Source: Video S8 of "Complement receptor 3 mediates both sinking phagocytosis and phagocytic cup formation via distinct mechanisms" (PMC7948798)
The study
The authors isolate resident peritoneal macrophages from wild-type or knockout mice, present them with human red blood cells coated with antibody and/or complement, and film in 3D over time how the macrophages engage these particles through Fcγ receptors and/or complement receptors.

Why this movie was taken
It tests the role of the tyrosine kinase Syk. The macrophages come from mice with Syk deleted in myeloid cells (Syk conditional knockout). The red blood cells were coated with IgM, which Fcγ receptors do not recognise, and complement C3b/iC3b. Green: macrophages, labelled with Alexa Fluor 488 anti-F4/80 antibody, which also marks their membrane. Red: cytosol of the red blood cells, loaded with pHrodo Red, a pH-sensitive dye that brightens as pH falls. Single panel: x-y optical sections, 48.8 µm × 48.8 µm, from spinning disk confocal z-stacks, 116 time points, one every 15 s (about 29 min), at 37 °C. No clock or scale bar is described.

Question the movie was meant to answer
What happens between macrophages lacking Syk and the complement-coated red blood cells they contact, and how do the shapes and positions of both change over time?

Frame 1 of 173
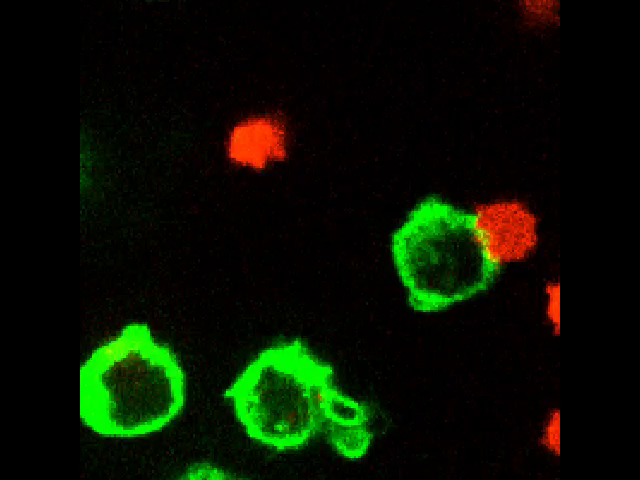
These macrophages are professional phagocytes, and the human red cells have been made into targets for their complement receptors. IgM on a red cell activates complement and leaves C3b/iC3b on its surface. Macrophages are known to bind iC3b mainly through the integrin CR3 (αMβ2), which must then couple to actin so that the membrane can wrap or draw in the particle. A completed phagosome would later acidify. Syk is the kinase that relays Fcγ receptor signals; with IgM bypassing those receptors and Syk deleted, the experiment asks whether complement receptors can capture and internalise prey without it.

At the start, one macrophage has already captured a red cell. Its F4/80-labelled membrane is flattened against the target along a broad contact, but most of the red cell still bulges outside, round and unwrapped, so this is binding or very early engagement, not ingestion. Another red cell lies free between the macrophages. The two lower macrophages hold no obvious intact red cell in this section, yet they extend blunt or pointed protrusions, and one bears looped membrane extensions, probably ruffles or blebs, so their surfaces are not inert. Uningested red cells already fluoresce, so pHrodo here shows where the prey is; only a later rise would suggest acidification.

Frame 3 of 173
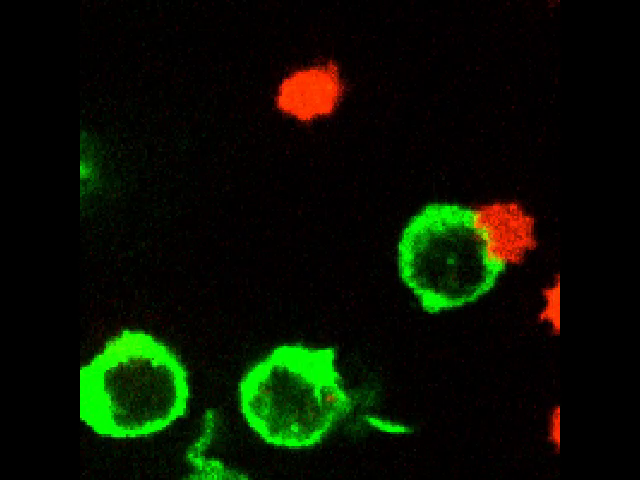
The macrophages keep remodelling their surfaces while the captured red cell stays held in place, so in the first few tens of seconds adhesion runs ahead of ingestion. Without Syk, the bond, presumably CR3 on iC3b, keeps that red cell fixed against the membrane. Most of it still lies outside, with no clear cup advancing around it, although its free edge has become more scalloped, perhaps through crenation. The free red cell, by contrast, drifts roughly one cell diameter with no macrophage touching it, probably carried by fluid flow.

The middle lower macrophage loses its looped extensions, and a thin curved strip of F4/80-labelled membrane appears beyond it, while the cell beneath raises a slender curved fold. Such rapid turnover favours actin-driven ruffles, cut edge-on by the optical section, over blebs, and the strip may connect to its cell out of plane. Syk loss therefore has not abolished spontaneous membrane protrusion.

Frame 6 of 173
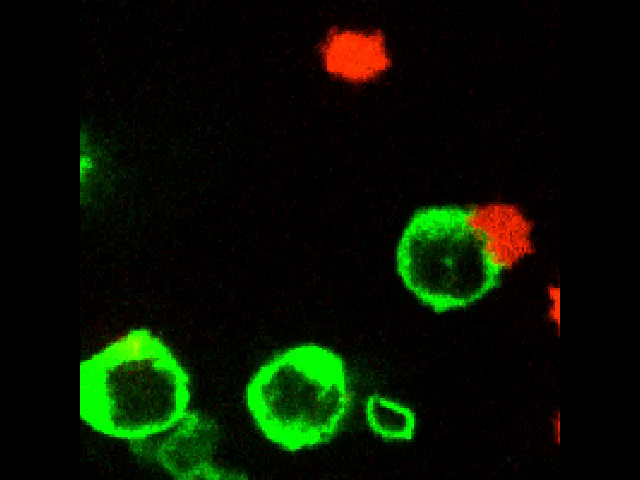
The middle macrophage seems to be folding its membrane into an empty cup while its neighbour continues to hold its prey without engulfing it. Within roughly half a minute, the F4/80-labelled strip beside the middle cell curves into an open U, then closes into a ring containing no red cell. That sequence suits a sheet-like ruffle curling round on itself, probably a macropinocytic-type cup, though a hollow protrusion or bleb moving through the section could also look like this. The cell below replaces its slender fold with a faint, rounded veil reaching the left macrophage, so bleb-like expansion is less excluded than I suggested earlier.

The captured red cell keeps its broad contact and mostly exposed outline; a small bump on its macrophage appears and retracts away from the contact. Protrusion in these Syk-deficient cells therefore is not yet directed around bound prey. The free red cell, spiky like an echinocyte, drifts on untouched.

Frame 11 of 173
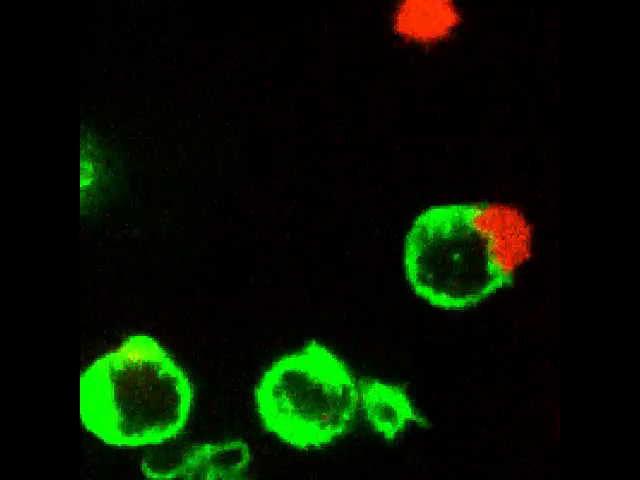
The macrophage holding prey is now beginning to fit itself around the red cell, a tentative first step from binding toward engulfment without Syk. Over roughly 50 seconds its body shifts toward the red cell, which stays nearly in place. A thin F4/80-labelled lip edges along one margin of the contact and a short point forms at the opposite margin, while the red cell seats slightly deeper and its free edge becomes smoother. Probably CR3 is spreading its bonds to iC3b outward while actin pushes or pulls the membrane along. Most of the prey is still exposed, so this could also be simple spreading of adhesion.

The middle macrophage's empty ring thickens, narrows its lumen, sprouts spikes and joins the cell by a thin bridge. That supports an actin-rich protrusion attached to the cell over a detached vesicle, and weakens my macropinocytic cup idea. The lowest cell's veil resolves into paired loops, so ruffling continues without prey. The free, spiky red cell drifts away uncaptured.

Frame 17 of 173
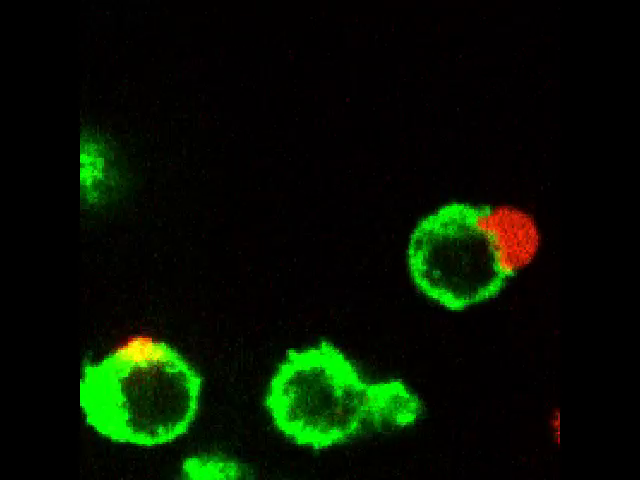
A second macrophage, the left one, now appears to be engaging prey, while the first pauses at the lip stage. Over about a minute, a pHrodo signal grows within the left cell's blunt protrusion, mixed with F4/80, and reaches its outer edge as the bump flattens. A bound red cell, partly covered by membrane, is probably moving into the optical section. The signal was faint there before, so this bump was perhaps a prey contact and not spontaneous protrusion, as I first implied. Overlap across the section's thickness means it cannot yet be called ingestion.

The first macrophage keeps the seat it has gained: its red cell's exposed face rounds and smooths, losing its spikes, and about 60% of its profile still lies beyond the cell's contour, compared with over 80% at the start. The membrane points at its margins do not advance. Without Syk, the prey has therefore settled part way into the cell with little wrapping, and for this minute goes no deeper overall.

The middle macrophage's hollow protrusion loses its lumen and broadens its bridge to the body, confirming attachment and suggesting retraction. The lowest cell's loops collapse into a compact lobe, showing that protrusion remains dynamic.

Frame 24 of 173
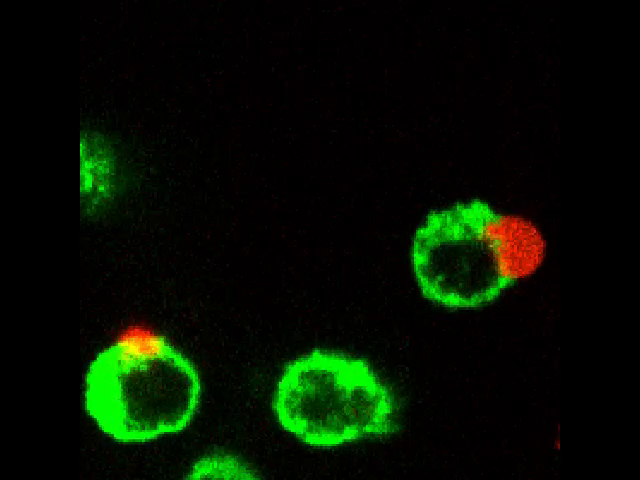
The macrophages keep hold of their prey, but neither red cell is taken in over this minute or so. On the left macrophage, the red cell's pHrodo-labelled cap comes to stand clearly beyond the F4/80-labelled edge, with overlap only at its base. That favours surface attachment over ingestion, though prey moving through the section could add to the change.

The other prey-holding macrophage thickens on one side of its contact: F4/80-rich, ruffled cytoplasm builds up there as the dark interior, probably the nucleus, becomes confined to the opposite side. This may be local actin-driven protrusion or cell reorientation, but no membrane arm extends over the red cell, whose exposed face stays round. Cell and prey shift slightly together, indicating that their bond holds.

The middle macrophage draws its protrusion back into a compact, oval body through a short, frayed remnant, which supports the retraction I suspected. Thus membrane remodelling without Syk continues, but is not yet producing engulfment.

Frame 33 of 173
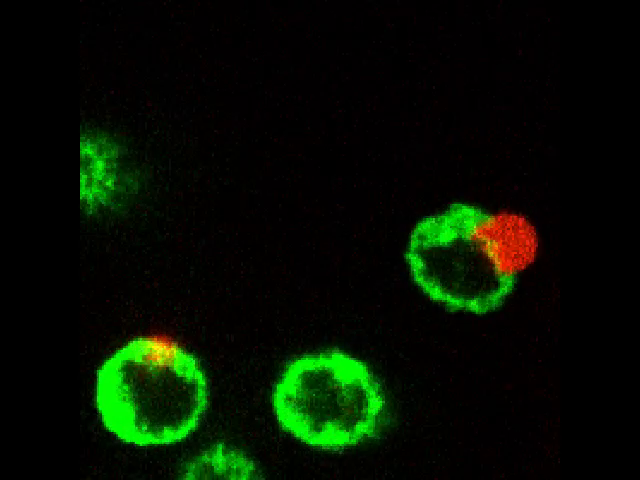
The first macrophage now draws its red cell inward without wrapping it, so engulfment without Syk begins as sinking. Over this minute and a half the prey keeps its size but moves about 0.7 µm closer to the macrophage's centre, and the share of its profile lying beyond the cell's rounded contour falls from over half to about a third. It tapers into the F4/80-rich cytoplasm at one margin of the contact, while its outer face stays round and no membrane arms advance. In early electron microscopy, complement-coated particles were described as sinking into the macrophage in this way [PMC7304309]. Probably actin pulls inward on CR3 bonds under the contact.

The left macrophage's prey ends flush with its surface, which is compatible with sinking too but is weaker evidence. Its pHrodo-labelled cap stands proud for most of the interval, then quickly shrinks and dims to a small patch overlapping F4/80, as its position shifts along the cell margin. The red cell could be settling into a depression, but prey rolling or tilting out of the section fits equally well. The dimming gives no sign of acidification.

The middle macrophage finishes withdrawing its frayed remnant and rounds up, completing the retraction.

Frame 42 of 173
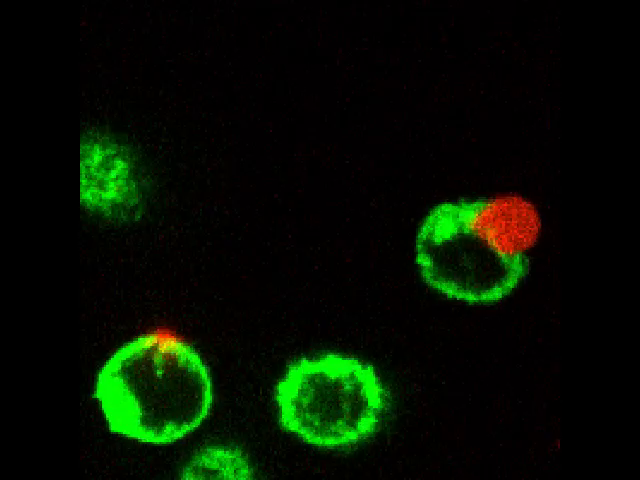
The first macrophage continues to draw in its red cell without extending arms around it, so inward movement persists without Syk. Over about another minute and a half the prey moves roughly 0.4 µm closer to the macrophage's centre at unchanged size, leaving a little over a quarter of its profile beyond the cell's contour. Cell and prey also shift together and the prey pivots slightly. Its tapered tip lies lodged in the F4/80-rich cytoplasm, closer to the dark, probably nuclear, interior, which suggests a sustained inward pull, probably through CR3, while its outer face remains round and uncovered.

The left macrophage shows no clear progress. Its pHrodo-labelled patch thins to a trace at the margin, then returns as a brighter cap just beyond the F4/80-labelled edge. This weakens my suggestion that this prey was sinking in; a bound red cell tilting or shifting through the section fits better, and the renewed signal is not evidence of acidification. A faint F4/80 streak appears beneath the contact, possibly a small membrane infolding, though it is too slight to call a cup.

The middle macrophage stays rounded, with no new large protrusion.

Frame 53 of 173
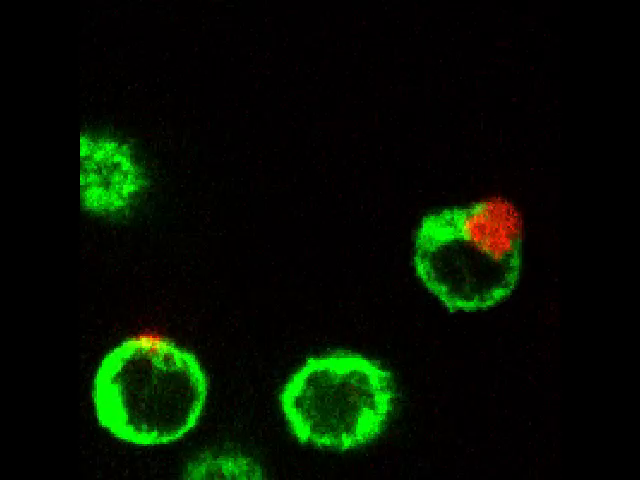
The first macrophage now raises thin membrane along the flanks of the red cell it has drawn in, adding slight wrapping to the sinking already under way without Syk. At the end of these nearly two minutes, F4/80-labelled membrane stands along both flanks of the prey, most clearly as a thin lip on one. The prey's buried end is more pointed and presses against the dark, probably nuclear, interior, but it goes no deeper than before, so the inward movement has slowed. Probably the rim of the contact is binding further iC3b through CR3 while actin holds the buried end. The prey's profile shrinks by about a fifth, mostly in the last half minute, which probably reflects tilting through the section rather than ingestion, and its outer face remains uncovered.

The left macrophage's prey signal fades to a trace, then returns further along the margin, again fitting a bound cell shifting through the section. F4/80-labelled membrane persists beneath the contact as a small meshwork, possibly infolding.

The middle macrophage briefly raises small looped ruffles, then flattens them, so its surface remains dynamic without prey.

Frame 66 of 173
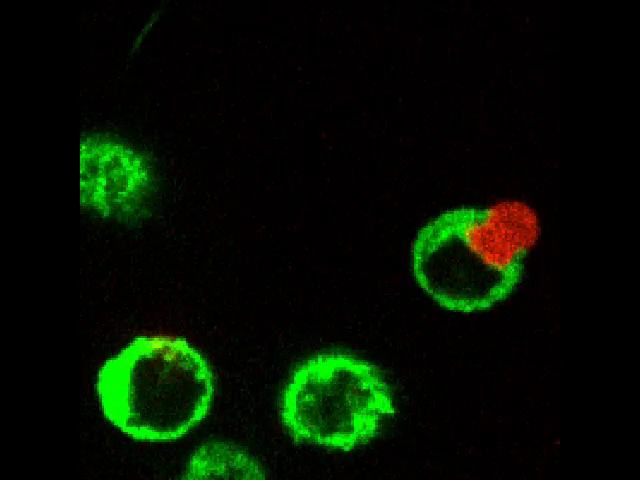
The macrophage with the exposed prey now grips its red cell around a waist, so this target is partly embedded even without Syk. Over about two minutes the prey develops an hourglass outline, with a blunt end pressed into the cell beside the dark, probably nuclear, interior and a round bulb outside, while F4/80-labelled shoulders meet it on both sides of the neck. Probably a cup rim, held by CR3 and tightened by actin, is squeezing the deformable red cell. In other work, phagocytes have been seen to deform red cells during internalisation and squeeze soft targets into dumbbells [PMC8585483]. The prey lengthens to about 7.5 µm in both directions: its inner end reaches roughly half a micrometre deeper while the bulb protrudes further. The inward movement therefore continues, but part of the prey is pushed or turned outward and it is not enclosed. The macrophage's formerly ruffled flank smooths as it rounds.

The left macrophage's prey signal fades to a trace, then returns weakly, mixed with the F4/80 meshwork just beneath the edge. Shallow infolding or section shift both fit. The middle macrophage grows short, jagged projections without prey.

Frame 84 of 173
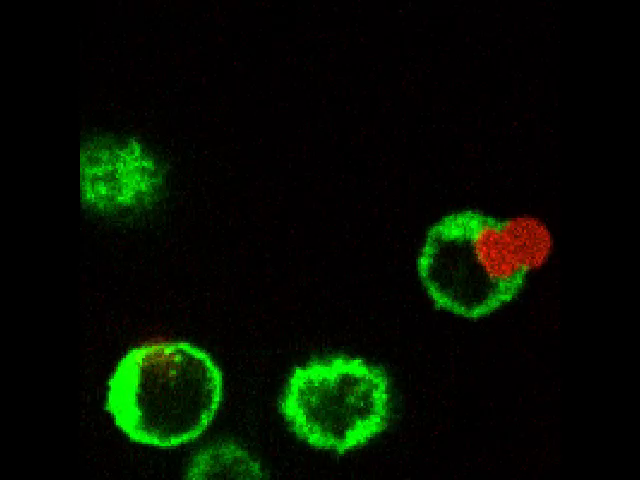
The macrophage with the exposed prey now holds its red cell in a stable, partly engulfed state without Syk. Over about three minutes the hourglass becomes more sharply waisted, with two lobes of similar size: one seated inside the cell against the dark, probably nuclear, interior, and one still bare outside. F4/80-labelled shoulders persist at the neck without advancing over the outer lobe. Probably an actin-supported cup rim, anchored through CR3 to iC3b, keeps squeezing the deformable prey but has not closed. The pair's axis turns slightly, so part of the sharper waist could come from a changed section through it. The stable waist makes simple adhesion less likely than an arrested or very slow cup.

The left macrophage's prey signal brightens briefly, fades, then shifts along the margin and spreads faintly beneath the F4/80-labelled edge among small puncta. Shallow uptake is possible, but a bound cell lying mostly out of plane fits as well, and there is no sustained brightening to suggest acidification. The middle macrophage retracts its jagged projections.

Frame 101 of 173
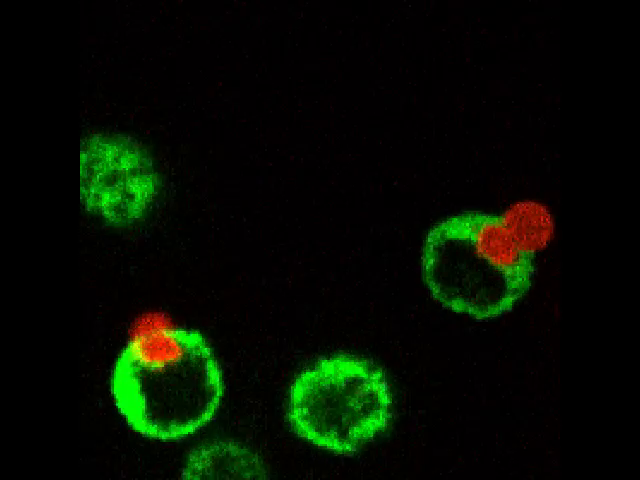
The left macrophage now proves to be partly engulfing its prey as well, so two Syk-deficient cells hold red cells in open, constricting cups. Over nearly three minutes its pHrodo signal first strengthens beneath the F4/80-labelled edge, wavers, then resolves into an inner lobe indenting the cell and a bare outer lobe, with F4/80-rich membrane flanking the neck. This corrects my preference for simple surface attachment: the prey was probably already partly embedded but mostly out of plane. The abrupt reappearance suggests that the pair rotated into the section, so it does not time the uptake. The inner lobe's greater brightness is weak evidence for acidification while both lobes appear connected and the cup looks open.

The other macrophage's red cell becomes more sharply waisted as its axis turns, yet its outer lobe stays round and uncovered. Probably actin tightens the CR3-anchored rim faster than membrane advances, squeezing prey without closing over it. The middle macrophage stays compact.

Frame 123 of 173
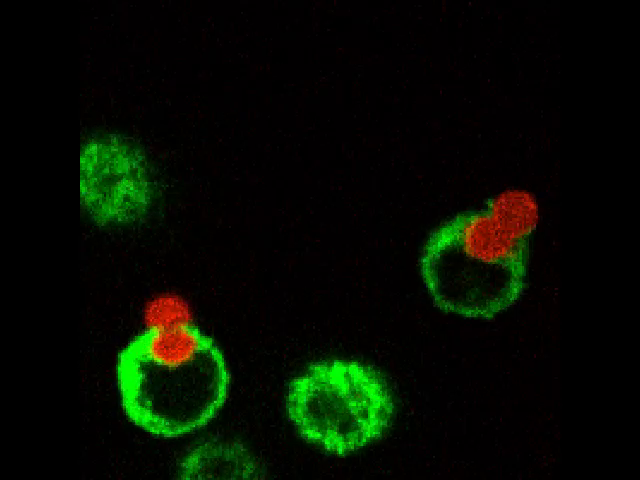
Both Syk-deficient macrophages keep their red cells in open, constricting cups, and over nearly four minutes progress is slow. On the left cell, the prey's outer lobe fades, then returns large and round as the pair turns into the section. A narrow neck joins it to the inner lobe, with F4/80-rich shoulders pinching on both sides. The two lobes now have similar pHrodo brightness, which removes my weak hint of acidification and suggests one continuous cytosol in an unsealed cup.

The other macrophage's inner lobe becomes slightly larger than the bare outer one and the dark, probably nuclear, interior flattens beneath it. Some contents may be squeezed inward through the waist, which stays near 3.5 µm wide, although the pair's axis also turns. By the end a small F4/80 tip appears beside the outer lobe, the first membrane to reach it, but does not yet cover it. Probably CR3 and actin still hold and tighten the rim, while membrane extension or closure lags; whether the lack of Syk causes that delay needs a wild-type comparison.

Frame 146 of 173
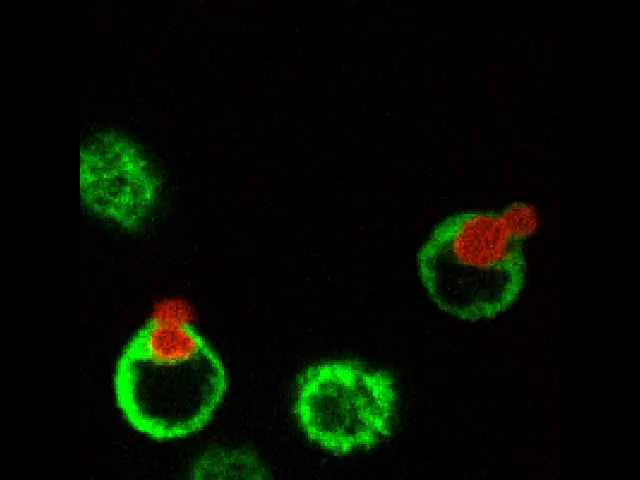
The macrophage with the exposed prey is now moving its red cell inward through the constricted cup and starting to cover what remains outside, so engulfment without Syk is slow but progressing. Over nearly four minutes the neck narrows from about 3.5 to 2.3 µm and the prey is drawn out to about 10 µm, while the outer lobe shrinks and the inner lobe swells and flattens the dark, probably nuclear, interior. Such reciprocal change suggests that red cell cytosol is flowing through the waist into the cup, probably as CR3-anchored membrane and actin squeeze the rim, though rotation may contribute. Thin F4/80-labelled membrane also spreads along the outer lobe, edging about a quarter of its rim by the end, so inward squeezing is now joined by wrapping. The inner lobe does not brighten, so nothing yet indicates a sealed, acidifying phagosome.

The left macrophage's prey behaves differently: its outer lobe dims, recovers and dims again within about a minute and a half while the inner lobe hardly enlarges, which fits rocking through the section better than transfer. Its F4/80-labelled shoulders send up brief points beside the neck, but no membrane spreads over the lobe. The middle macrophage raises a small ragged ruffle without prey.

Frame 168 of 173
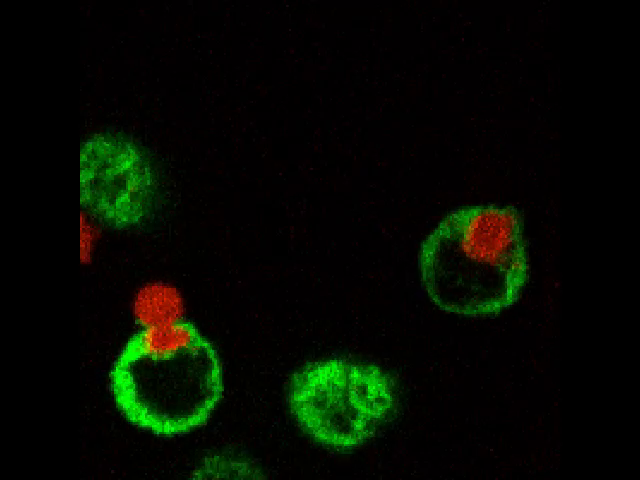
The first macrophage now appears to complete engulfment without Syk by covering the last of its prey and then drawing it in. Over the first minute and a half a thin F4/80-labelled sheet spreads around the shrunken outer lobe until membrane extends past its tip. The covered lobe then shortens to a stub, loses its waist and merges with the inner lobe, so that by about 28 min the whole visible pHrodo-labelled profile lies within the cell's rounded contour. Membrane extension therefore finishes an uptake that began with inward pulling, probably with the CR3-anchored rim sliding over the last bulb on actin, and Syk seems dispensable for ingestion in this cell. The inner lobe does not swell to match, so some prey may lie out of plane, and one section cannot prove sealing. The unbrightened pHrodo shows no acidification yet.

The left macrophage remains stalled. Its prey's outer lobe returns large and round within a minute, confirming that the earlier dimming was tilt, and it stays bare. The inner lobe flattens and becomes lopsided below the neck, suggesting sustained constriction without inward transfer. Neighbouring Syk-deficient cells thus differ greatly in pace. Another red cell drifts up to the macrophage at the edge of the field and stays beside it, probably a new contact.

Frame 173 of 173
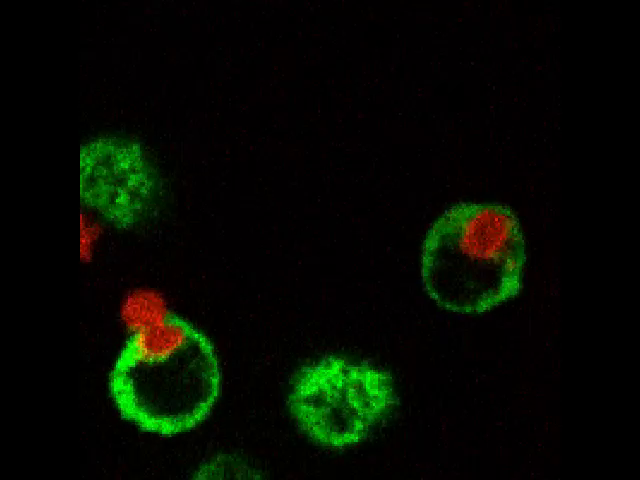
Two Syk-deficient macrophages end the movie at different stages of the same process: one has apparently internalised its red cell, while the other still squeezes its prey through an open cup. In the first, the pHrodo-labelled prey stays compact within the F4/80-labelled outline for nearly another minute, with membrane along its outer face, which supports ingestion. The signal does not brighten, so acidification is still not evident, and sealing is unproven.

On the left macrophage, the outer lobe swings sideways on its neck and shrinks slightly, as the flattened inner lobe becomes fuller and rounder against an F4/80-lined cup. Some cytosol may be passing inward, so my "without inward transfer" may have been too firm, but the pair's turning could produce the same change.

Overall, complement capture, constriction and apparent engulfment can proceed without Syk, probably through CR3 and actin. Whether Syk loss slows closure needs wild-type cells for comparison.

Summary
Complement fragments C3b/iC3b on a red cell let a macrophage capture it, probably through CR3. Actin must then draw the prey in or extend membrane around it. IgM bypasses Fcγ receptors, and these macrophages lack Syk.

One macrophage already held prey at the start, with over 80% of its profile outside. The red cell sank in from the beginning, with a pause near 2–4 min, so that by 7 min only a quarter to a third lay beyond the cell's contour, though almost no membrane had risen around it. By 11 min the prey was waisted, and by 14 min it had two lobes. The neck tightened from about 4.5 to 2.3 µm by 24 min as the inner lobe grew. Thin F4/80-labelled membrane reached the outer lobe near 20 min and surrounded it by about 26 min, and by 28 min the visible prey lay inside.

The left macrophage had prey visible at its surface by about 3 min, revealed a constricted, half-embedded cell near 16–17 min, and still had an open cup at the end. The middle macrophage ruffled without prey, vigorously at first. The first prey's pHrodo signal fell by over a third, then levelled off; no rise signalled acidification, but bleaching could hide a small one.

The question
Macrophages lacking Syk hold complement-coated red cells, draw part of each inward and squeeze it into an hourglass. One apparently internalises its prey, while the other does not finish. The macrophages round up, their F4/80-labelled shoulders grip the neck, and their probably nuclear interiors are indented.

The movie answers the question partly. Frames 1–59 show binding and gradual sinking, 66–123 constriction in open cups, and 123–168 covering and apparent completion in one cell. Syk is therefore probably not strictly required for complement-driven uptake. In the study's companion movies, a second Syk-lacking macrophage takes in such a red cell through a similar sequence roughly 18 min after contact, while Syk-lacking cells hold IgG-coated red cells for 10 min without ingesting them. A wild-type macrophage closes membrane over a complement-coated cell within the first 3–4 min of filming, but one example does not show that Syk loss slows the process. A single optical section cannot prove sealing.

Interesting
First, inward pulling comes first and wrapping last. Early electron microscopy described complement-coated particles as sinking into macrophages, while later live imaging found actin-based protrusions in every uptake event observed [PMC7304309]. Here one cell seems to do both: sinking and constriction for about 20 min, then a thin sheet over the remaining lobe. I am confident of the order, less so of the mechanism. Imaging F-actin and myosin II, with myosin or formin inhibition and CR3 blockade, would test it.

Second, the internalised profile is smaller than the original red cell, and a small pHrodo speck mixed with F4/80 lies nearby at the end. Some prey may be out of plane, or a fragment may have been nibbled or pinched off. Confidence is low. Measuring prey volume through the z-stacks, with a red cell membrane dye, would separate these.

Third, embedded lobes flatten the dark interior. If this is the nucleus, its resistance might limit uptake and help explain why the two cells differ in pace; prey orientation or receptor number could too. I am fairly sure of the indentation only. A nuclear stain and many tracked cells would test the link.

